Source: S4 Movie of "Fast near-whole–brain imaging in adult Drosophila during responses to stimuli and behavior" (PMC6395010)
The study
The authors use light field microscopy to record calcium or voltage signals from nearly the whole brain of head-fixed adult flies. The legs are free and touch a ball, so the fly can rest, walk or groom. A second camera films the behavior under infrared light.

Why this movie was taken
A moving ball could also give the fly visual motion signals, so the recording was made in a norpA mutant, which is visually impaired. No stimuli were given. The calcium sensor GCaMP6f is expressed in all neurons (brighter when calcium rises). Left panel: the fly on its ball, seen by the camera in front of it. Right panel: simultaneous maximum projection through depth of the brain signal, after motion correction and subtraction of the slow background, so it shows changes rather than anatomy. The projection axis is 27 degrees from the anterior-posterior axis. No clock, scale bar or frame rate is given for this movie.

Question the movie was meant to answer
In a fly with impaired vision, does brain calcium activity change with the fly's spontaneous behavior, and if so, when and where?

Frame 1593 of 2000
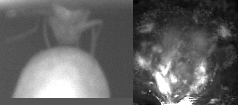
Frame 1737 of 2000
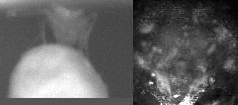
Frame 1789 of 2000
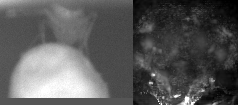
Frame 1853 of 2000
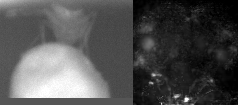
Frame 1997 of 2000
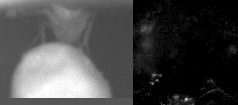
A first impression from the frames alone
Bilateral lateral areas pulse four times in the rest after the second walk, with one side failing progressively. Frames and notes: after the legs stop near 1709, both areas brighten and fade together with peaks near 1769, 1829, 1869 and 1929, while the ventral walking signal only decays. The peaks are roughly 40 to 60 frames apart. The side with stronger ventral activity keeps most of its amplitude and the other weakens. No matching series is seen in the rest after the first walk. Inference: a shared intermittent drive active in rest, with adaptation or lateralised gain. It could be internal, come from rest-encoding ascending neurons, or follow unseen antennal, proboscis or abdominal movement.

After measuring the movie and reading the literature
Two mirror brain spots pulse after walking stops
In one rest of one nearly blind fly, two mirror-image spots at the sides of the brain lit up together four times while the legs stayed still, with the first flash equal on both sides and the next three weaker on the right.

Some tests that this finding needs could not be run: no calcium-insensitive channel for this fly, no unprojected volume, no film of antennae or abdomen. The series appears in 1 of 2 post-walk rests of one fly and in 0 of 4 other movies, searched coarsely.

Within that one rest the pulses are clear. After the second walk ends near frame 1709, two rounded lateral areas brighten together four of four times, near 1769, 1829, 1869 and 1929, while the ventral walking signal only decays. Left and right correlate at 0.91 against a null 95% level of 0.35. A map seeded on either side picks out essentially these two areas, and in the first event each rises over 30 grey levels while its surroundings fall.

The asymmetry is narrower than first written. Event 1 is equal on both sides; the next three are weaker on the right in 6 of 6 measurement choices. None of the six falls strictly step by step, so 'progressively' fails. Scaled to each area's own brightness, the side difference disappears. The left event size also shrinks. Background subtraction prevents choosing between true gain change and scaling.

Movement is not fully excluded. Of 21 position, brightness and motion tests, 18 lie within the shift null, including head, proboscis and leg motion. Three exceed it nominally: a sub-pixel sideways shift of a central ventral spot and brightness in two behavior regions. About one is expected by chance. Landmark brightness does not pulse, and the GFP movement components the authors show sit at brain edges.

The 'shared drive' reading fits what is seen; its source is untested. 'Active in rest' is only partly right: the first rest has no series, and the left area also lights as the first walk starts, though not the second. The place may be the AVLP, judged by position against the paper's norpA map, without registration. Rest- and puff-encoding ascending neurons target that region and are candidate inputs only.

The source paper uses this fly for the walking increase and shows it only as a time-averaged map; S6, S8 and S9, opened last, do not show the pulses. The nearest opened paper already reports bilaterally symmetric activity not explained by measured behavior. What is left as new is this place and this series, once. The useful next step is many rests of many flies, in volume, with the whole body filmed.

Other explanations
1. UNSEEN OR SMALL BODY EVENT (proboscis, antenna, abdomen, posture), about 22%. For: AVLP is multimodal; right-leg-region and top-strip brightness exceed the null nominally. Against: head, proboscis and leg motion energy do not (0 of 4), and the pixelwise map does not beat its null. Antennae and abdomen are not resolved.
2. BRAIN MOVEMENT OR RECONSTRUCTION ARTEFACT, about 10%. For: the GFP control has rhythmic movement components; one of six landmark coordinates follows the pulses beyond its null (spotmid x, r -0.43; displacement about 0.24 px). Against: landmark amplitudes do not pulse (0 of 3), both sides brighten together, blobs are not edge-shaped.
3. BACKGROUND SUBTRACTION OR DISPLAY, about 5% for the pulses. A 15-30 s box average cannot make brief local rises. For the ASYMMETRY it is a serious rival: scaling to local brightness removes it.
4. SEROTONERGIC AVLPshell released from walk inhibition (PMC10168698), about 3%. Against: blobs are round and brighten at the first walk onset.

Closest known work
NEAREST: PMC10495430 (Schaffer 2023; opened, passages). Same: activity left after regressing out behavior sits in small, often bilaterally symmetric groups, on seconds to minutes. Differs: cells, with named examples in pars intercerebralis and dorso-posterior groups; no AVLP passage found. LEFT AS NEW: the place and the four-pulse series in a post-walk rest, in one fly.
PMC10168698 (Aimon 2023; opened, passages). Same lab and method: AVLP components with opposite walk relations, and ongoing components unrelated to walk. Differs: walk-aligned; no bilateral rest pulses in passages read.
PMC10076225 (Chen 2023; opened, passages). Rest and puff ascending neurons target AVLP. Differs: axons recorded in the neck, rest-epoch signal.
PMC6395010 (source; opened): S25 voltage oscillations in other regions.
Not found in the open PMC search: Mann et al. 2017, which the source cites as ref 26.

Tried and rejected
Progressive failure of one side: not supported, 0 of 6 measurement choices fall step by step and scaling removes the difference. Leg or ball motion as cause: flat. Global decay or recovery: surroundings fall while blobs rise. Rest-only activity: rejected. Rigid head shift: r 0.36 on one axis, within null (p=0.12). Frames to seconds from step cadence: failed, so intervals stay in frames. Lateral pairs in S1, S3, S5, S7: top pairs were midline structures, edges or near noise. S7's slow diffuse fluctuation (about 241 frames) is not the same.

